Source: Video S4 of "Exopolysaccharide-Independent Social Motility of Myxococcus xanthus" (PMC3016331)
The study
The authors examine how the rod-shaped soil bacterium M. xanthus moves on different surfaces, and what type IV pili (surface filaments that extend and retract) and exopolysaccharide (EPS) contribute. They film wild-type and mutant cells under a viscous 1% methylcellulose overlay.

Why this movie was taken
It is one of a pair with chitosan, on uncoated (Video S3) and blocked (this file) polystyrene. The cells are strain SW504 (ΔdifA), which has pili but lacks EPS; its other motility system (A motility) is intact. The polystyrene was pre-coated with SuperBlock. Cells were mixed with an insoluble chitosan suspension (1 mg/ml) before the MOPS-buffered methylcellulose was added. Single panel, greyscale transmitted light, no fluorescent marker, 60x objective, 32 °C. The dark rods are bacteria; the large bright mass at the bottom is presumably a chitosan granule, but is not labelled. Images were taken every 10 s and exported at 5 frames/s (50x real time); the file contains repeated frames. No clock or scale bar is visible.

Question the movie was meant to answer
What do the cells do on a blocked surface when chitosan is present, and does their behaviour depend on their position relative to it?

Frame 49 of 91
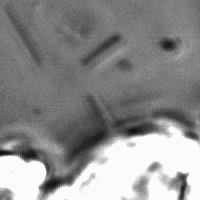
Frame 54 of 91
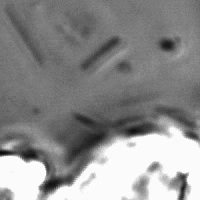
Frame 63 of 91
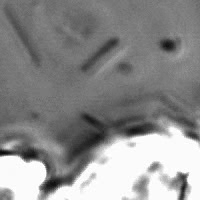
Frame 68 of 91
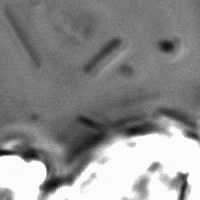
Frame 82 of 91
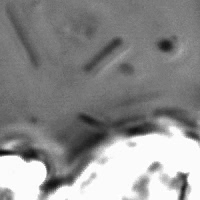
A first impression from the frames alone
The tethered cell swings far more than the untethered cells, the reverse of what passive tethering predicts. Seen: after capture the body turns roughly 40 degrees in one step, and later about 25 degrees out and back, with the granule-side pole nearly fixed. Free rods usually turn a few degrees per step in the same medium. Known: a rod pivoting about one end has roughly four times the rotational drag of one turning about its centre, so its thermal swings should be smaller. Inference: the free rods act as an internal thermal reference, and against it the captured cell's swings look too large to be passive. Pili retracting or releasing off-axis could supply the force. Otherwise the free rods are stuck to the blocked plastic, or the polymer is locally thinner beside the granule. This partly restores the active-swing reading that the notes downgraded.

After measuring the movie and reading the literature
Granule-caught bacteria swing more than their free neighbours
After a soil bacterium was caught end-on by a chitosan grain, its body swung out and back by about 25 degrees once, more than loose neighbours did in any image, and a second rod held on the grain did the same; retracting surface filaments are the likeliest cause, but this was not tested.

The tests that would settle the cause (pilT, de-energised or inert tethered rods, pilus imaging, local viscosity) cannot be run on this file. What follows is a confirmed observation with an untested mechanism.

A Myxococcus cell lacking EPS but keeping its pili is pulled onto a chitosan granule between frames 44 and 49 and then stays held by one pole. The first reader claimed it swings more than loose cells, though passive tethering should make it swing less.

The pixels support the comparison. The file holds 20 real images at 10 s and the granule is stationary. After the reel-in, the cell turns by +7, 0, -8, +27, -25, -5 and -3 degrees about a nearly fixed point. A second rod on the granule rim, quiet to frame 30, later pivots about one end and makes its own +24/-21 swing at frame 63. So 2 of 2 held rods make one swing above 20 degrees each, against 0 of 48 free-rod steps; over the same late images the free rods never exceed 2.7 degrees.

The evidence is narrow. Remove one image from each rod and RMS falls from 14.6 to 5.1 and from 12.8 to 6.4. The first 37-degree turn belongs to capture. Other movies do not cleanly repeat it: the S3 granule cell shows a 15-degree step only, and a cell off the granule there also turns widely. In S2, without chitosan, no 20-degree out-and-back pair occurs in 869, but one off-granule rod reaches nearly the same RMS over seven steps. Large turning is therefore not unique to chitosan-held cells.

If free rods turn thermally, a one-end pivot should step about 1.2 degrees. After tilt correction the swing is still 17-24 degrees. Free rods are not all stuck, although rod A may be hindered. In the frame 73 step the rim rod and a small particle also moved, so a shared disturbance is not excluded, but the two held rods' swings are uncorrelated. Active pilus pull or release is the best reading, about 60%.

The source attributes the jump to pilus retraction and shows this cell in Fig. 3B; a text search for swing, pivot, rotation or angle found nothing. The nearest opened paper describes pilus-tethered, standing cells of this strain in the same medium as direct evidence of retraction. What remains new is a small one: pivoting on chitosan, measured against free rods in the same field, in two rods.

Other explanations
1. Passive swing with less drag, from lifting off the plastic or locally thin polymer, about 20%. For: body is lifted; polymer there unmeasured. Against: lifting gives perhaps 2-3 fold (estimate), while excess variance is over 100-fold against the pivot prediction; a faint particle by the other lobe moves 1.2-1.6 px per axis per step, against 0.8-1.3 for others, slightly more but sizes are unknown; the rim rod was quiet beside the granule early (possibly adhered).
2. Flow or contact at the granule, about 12%. For: several objects move in frames 35-54; rim rod and small particle move in the frame 68-73 step. Against: directions differ (rod B toward the granule, dark spot away); free rods A and B step at most 2.7 deg from 49 on; swings of the two held rods are uncorrelated, r=-0.15, n=7.
3. Projection of an inclined rod, about 5% as sole cause: enlarges the angles, but 17-24 deg remains.
4. Free rods stuck, a false thermometer, about 3% alone. Rod B moved 4.5 then 3.9 px toward the granule; B and C angular spread grows about linearly with time, but rod A's does not, so A may be hindered.
5. Codec or drift: rejected.

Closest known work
Nearest opened: PMC4731782 (passages): same strain SW504 in 1% methylcellulose; EPS- cells tether by pili and stand up about 3 times more than wild type, and this is called direct evidence of pilus retraction. Left as new: pivoting on chitosan, and the angular comparison of held with free rods.
PMC3016331 (source, passages opened): same capture, read as TFP retraction; no swing measured.
PMC6581867 (passages): Caulobacter Tad pili pull pole-attached cells upright, tilt measured, pilA dependent; other species, with flow.
PMC5385500 (passages) and PMC4263163 (passages): P. aeruginosa slingshot jumps with reorientation on pilus release; crawling cells, not granule-held.
PMC13584747 (passages): M. xanthus pilT/pilU movement on agar; no tethered angles in those passages.
PMC9568603: abstract only.
Jiggling of pili-tethered cells in earlier twitching work is from memory, a lead only.

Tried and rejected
Codec repeats or drift. A first fit of rod B that never left its start was discarded (replaced by). Tilt as sole cause. Free rods all stuck. Thin polymer from particle motion: inconclusive. Rim-rod frames 35-39 merge two objects and give no steps. S1 tracks contain linking errors, so only a rough positive control. My earlier draft called S2 a clean negative and said no other object moved at frame 73; both were too strong and are corrected.

